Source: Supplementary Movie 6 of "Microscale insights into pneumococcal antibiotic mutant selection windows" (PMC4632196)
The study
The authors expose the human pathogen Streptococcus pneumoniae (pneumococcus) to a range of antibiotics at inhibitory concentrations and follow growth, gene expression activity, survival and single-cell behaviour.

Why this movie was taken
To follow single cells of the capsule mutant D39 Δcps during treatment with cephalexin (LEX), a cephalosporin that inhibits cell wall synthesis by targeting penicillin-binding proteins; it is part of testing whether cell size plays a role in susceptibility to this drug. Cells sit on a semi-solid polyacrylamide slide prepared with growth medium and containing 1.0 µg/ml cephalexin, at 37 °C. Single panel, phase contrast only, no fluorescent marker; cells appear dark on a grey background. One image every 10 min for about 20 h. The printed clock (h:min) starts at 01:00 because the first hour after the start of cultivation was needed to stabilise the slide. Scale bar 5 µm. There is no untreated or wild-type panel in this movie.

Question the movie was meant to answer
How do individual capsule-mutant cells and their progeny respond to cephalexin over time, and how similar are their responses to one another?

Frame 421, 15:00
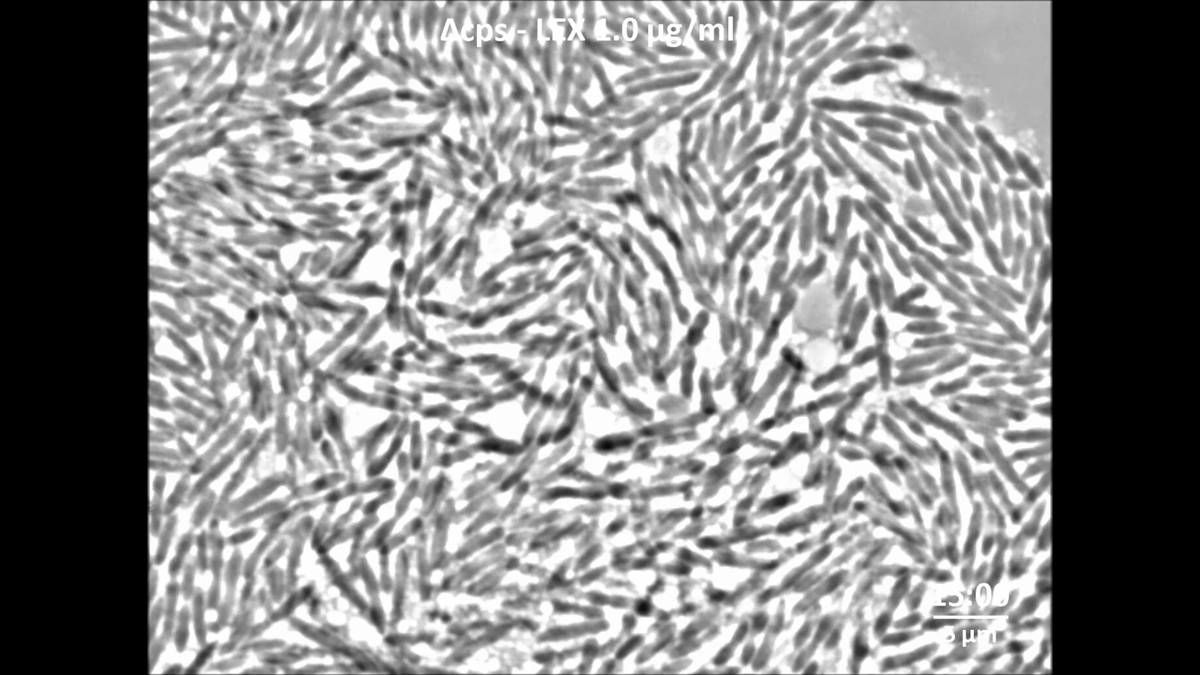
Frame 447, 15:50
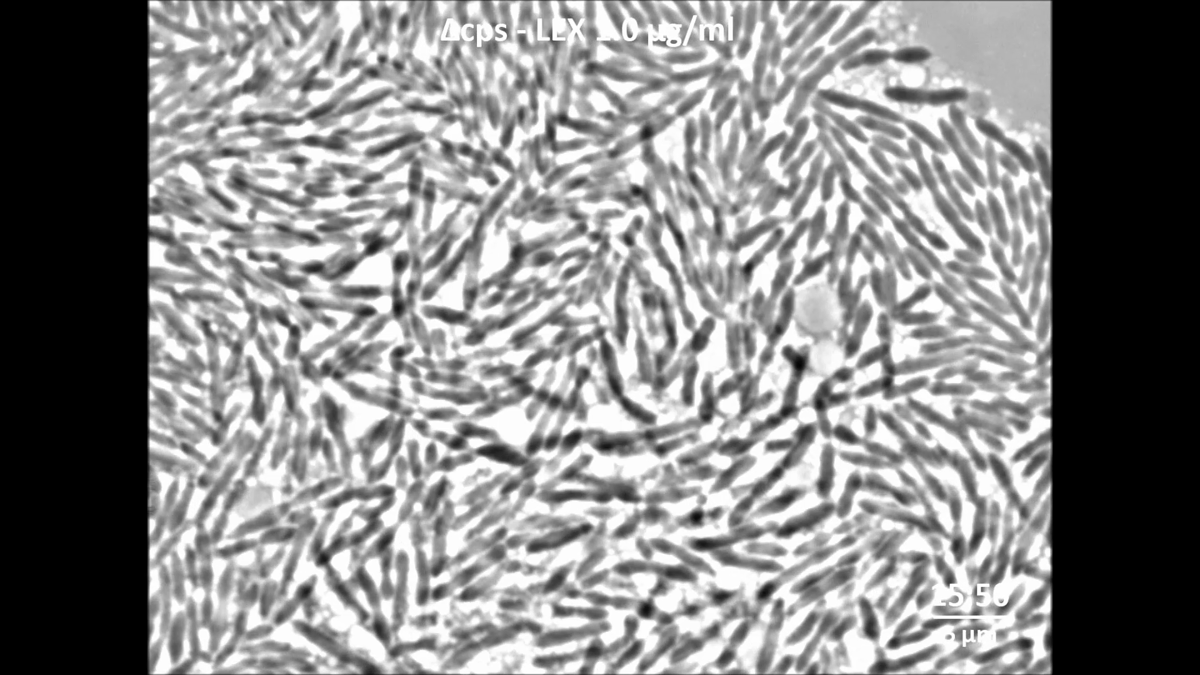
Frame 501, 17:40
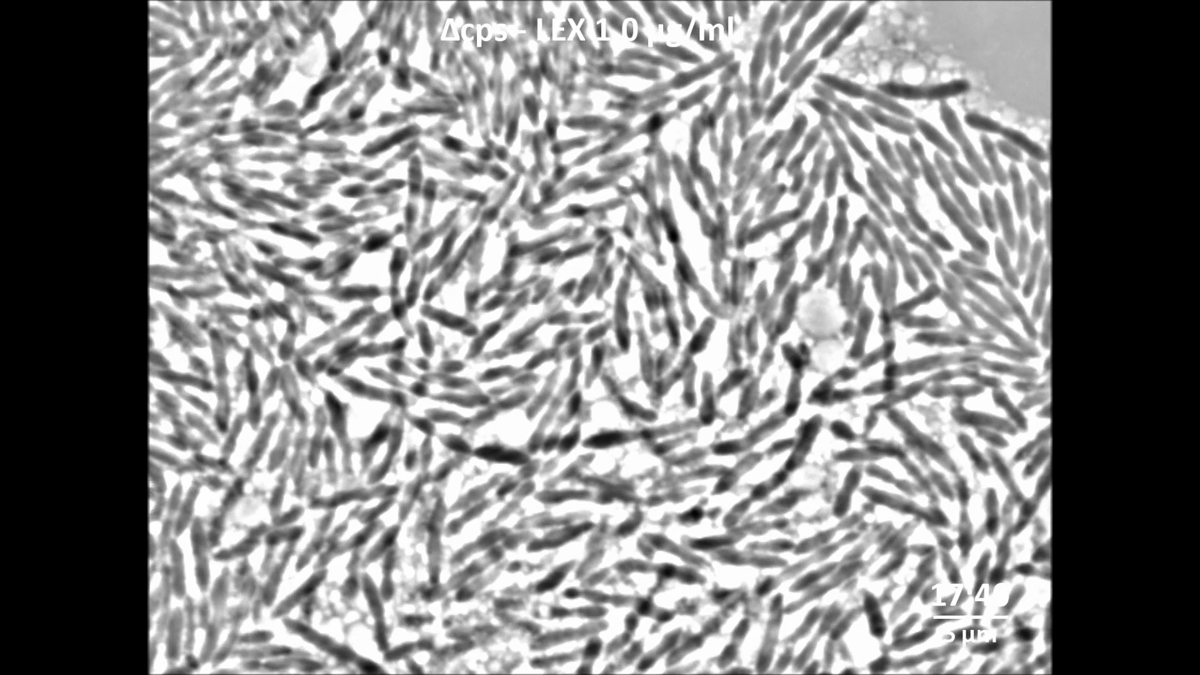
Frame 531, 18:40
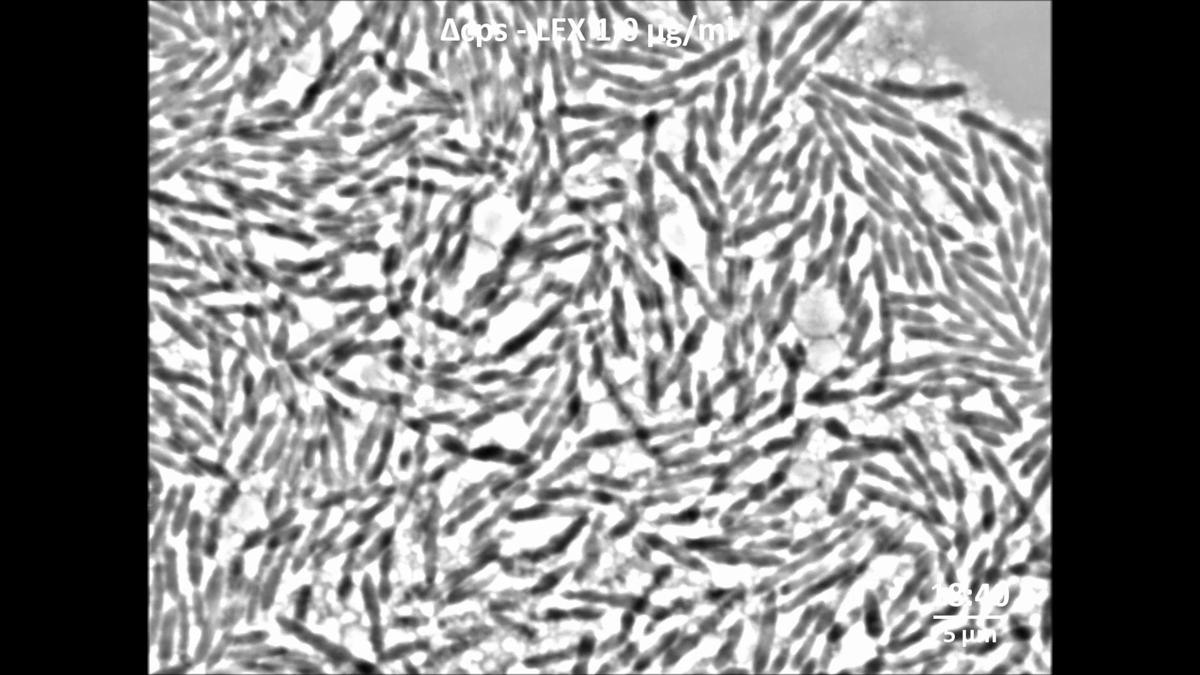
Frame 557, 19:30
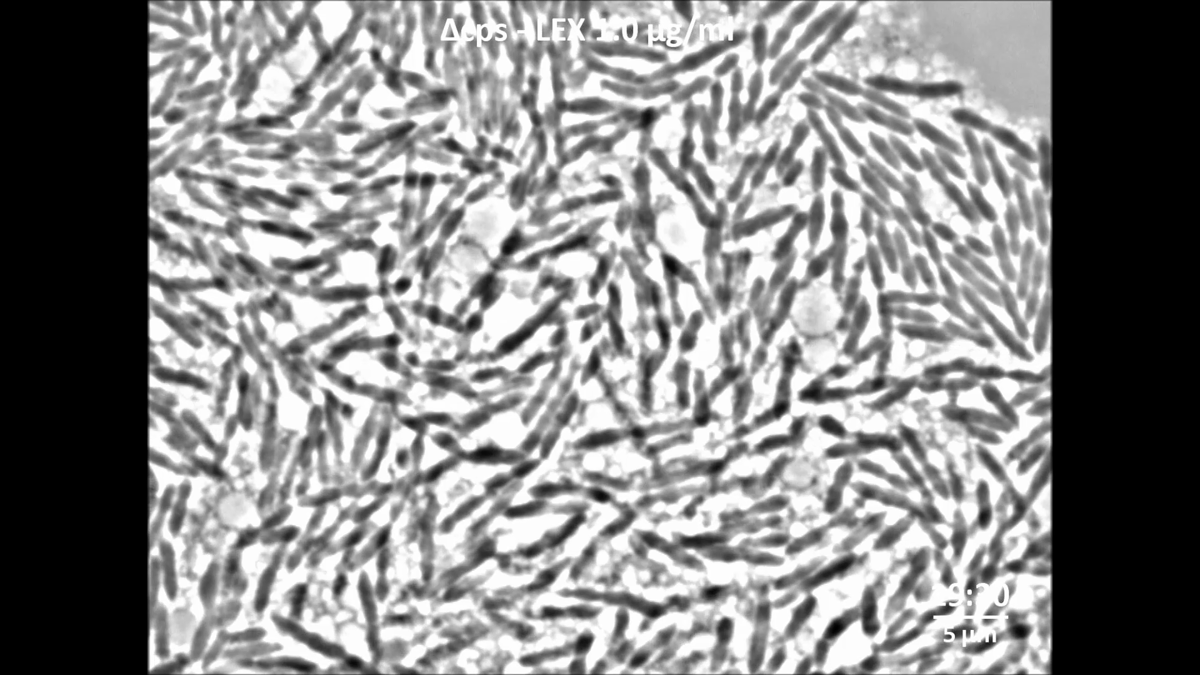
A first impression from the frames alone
Rounded bodies may hold more membrane than one ordinary rod can supply. Seen: a grey body about 2.5 × 3.5 µm appears within ten minutes, covers two to three times a rod's projected area, then rounds up and lasts to the end, over 6 h. The earlier marginal balloon spreads to about 4 µm across in 20 min. Established: lipid bilayers stretch only a few percent before they rupture. Inference: taking rods as roughly 0.8–1 µm wide and 3 µm long, surface area is about 8–9 µm². A flat 4 µm disc already needs about 25 µm², and a 3 µm sphere about 28 µm². The extra membrane could come from a long filament or unseparated chain, fusion of several failed cells, or lipid synthesis that continues after wall failure. The last would make the body L-form-like rather than dead. Flattening under the slide lowers the need but may not remove it for the 4 µm balloon.

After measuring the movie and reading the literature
Three membrane balloons traced to long parent chains
In drug-treated pneumococci, each of three round pale bodies that we traced back (3 of 3) appeared as a long cell or two-cell chain of 5–6 µm vanished; its membrane can roughly supply a flattened body in one or two of the three cases, while one stays short unless other membrane is counted.

When cephalexin stops a pneumococcus from keeping its wall intact, many cells collapse into debris, but some leave a smooth, pale, round body. The first reader argued that such bodies hold more membrane than one rod supplies, hinting at a chain, fusion or membrane growth. The decisive tests (height, membrane and permeability dyes, labelled strains) cannot be run on this phase-contrast movie, so cause is untested.

The bodies are real. Body 1 appears between frames 411 and 417 as a 2.8×3.4 µm object and stays to the end. The marginal balloon appears between 231 and 237, but is a 4.5×2.4 µm oval at 241 that rounds to about 3.3 µm, not a 4 µm disc.

The main correction concerns the parent. In 3 of 3 bodies traced, what vanished was 5.4–6.0 µm long: a two-cell chain for the balloon, two segments for body 1, and a long cell or chain for a third body at frame 211. Parent identity is read from neighbours across 10 min gaps.

The membrane budget is only partly balanced. Depending on the phase edge, parents carry 13–17, 15–18 and 14–17 µm2; a pancake of assumed 0.5 µm thickness needs 13–20, 18–20 and 12–14 µm2. It closes for body 3, nearly closes for body 1 at the upper width, and leaves the balloon short by 7–60% after 237. The balloon also grows from 237 to 241. Septal membrane, underread width or fusion with nearby debris could cover this; none was measured.

A living, growing body has little support. Interior phase is close to background at first sighting in 3 of 3, while parents were dark, which suggests, but does not prove, lost contents. By hand outline body 1 rises at most 15% and is then flat for hours, and body 3 shrinks; the automatic trace failed.

In the wild-type ampicillin panel, the one body budgeted appears as two filament pieces vanish, together enough for a flat body of that outline; this fits pooling or fusion too. Late untreated cells form dark clumps without such balloons in the frames viewed.

The source paper describes midcell inflation and bursting, and Supplementary Figure 10c shows stills of this movie, but it does not name or measure the bodies in the passages read. Long or dividing rods becoming round after wall loss is known in Pseudomonas, and membrane outliving lysis in Bacillus. What remains is a modest new case in three bodies: of the reader's options, the long parent is seen; fusion stays open, and L-form-like synthesis is neither needed nor excluded.

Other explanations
1. Lipid synthesis after wall failure (L-form-like): about 0.05. For: balloon growth 237→241, body 1's 0–15% early rise, balloon's shortfall. Against: nearly full size within one or two 10 min steps; body 1 then flat for hours; body 3 shrinks; phase contrast lost at once. No division or budding seen in the three. Not tested with a dye or a block.

2. Fusion with another failed cell or debris adding membrane: about 0.25. For: balloon beside debris and a bright ghost, and short of membrane; the ampicillin case loses two pieces for one body. Against: not needed for body 3.

3. Fluid gap, not a membrane body: under 0.05. Against: dark rim and rounding on open medium.

4. True sphere about 3 µm across: under 0.05, since it needs 30–34 µm2, about twice the parent; height was not measured.

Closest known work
Nearest: PMC4834629 (opened at passages), P. aeruginosa explosive lysis: long rods (some 3–4 times neighbours; 33 of 156 dividing) turn into round cells on wall loss. Differs: Gram-negative, endolysin-driven, round cells exclude dye and 86% last under 60 s. What is left as new here: long parents and hours-long emptied bodies in β-lactam-treated pneumococcus, with a rough membrane budget, in three bodies.

PMC5589764 (opened at passages), B. subtilis: membrane extrudes through wall holes, rounds up, ghosts remain. Differs: small vesicles, endolysin.

PMC8372035 (opened at passages), cephalexin-treated E. coli: bulging and lysis; membrane yield strain about 10%. Differs: Gram-negative, attached bulge.

Search openings only, not opened: PMC6456293 (LytA-driven penicillin lysis in pneumococcus), PMC4510147 and PMC7434903 (L-form growth). No membrane budget of such pneumococcal bodies was found in 7 searches.

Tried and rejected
Threshold segmentation of all rods kept only darkest cores (width about 0.45 µm) and broke chains; not used, and it would have made the shortfall larger. Automatic radial tracing of body 1 gave 8.4–11.1 µm2, rising to 447, falling at 481 and rising to 601; the overlays show it jumping to the halo, so it was dropped, but the plateau therefore rests on hand outlines. Two other late pale areas had no traceable parent. Outlines and parent axes are hand-placed; the three bodies were chosen for visibility, not sampled.

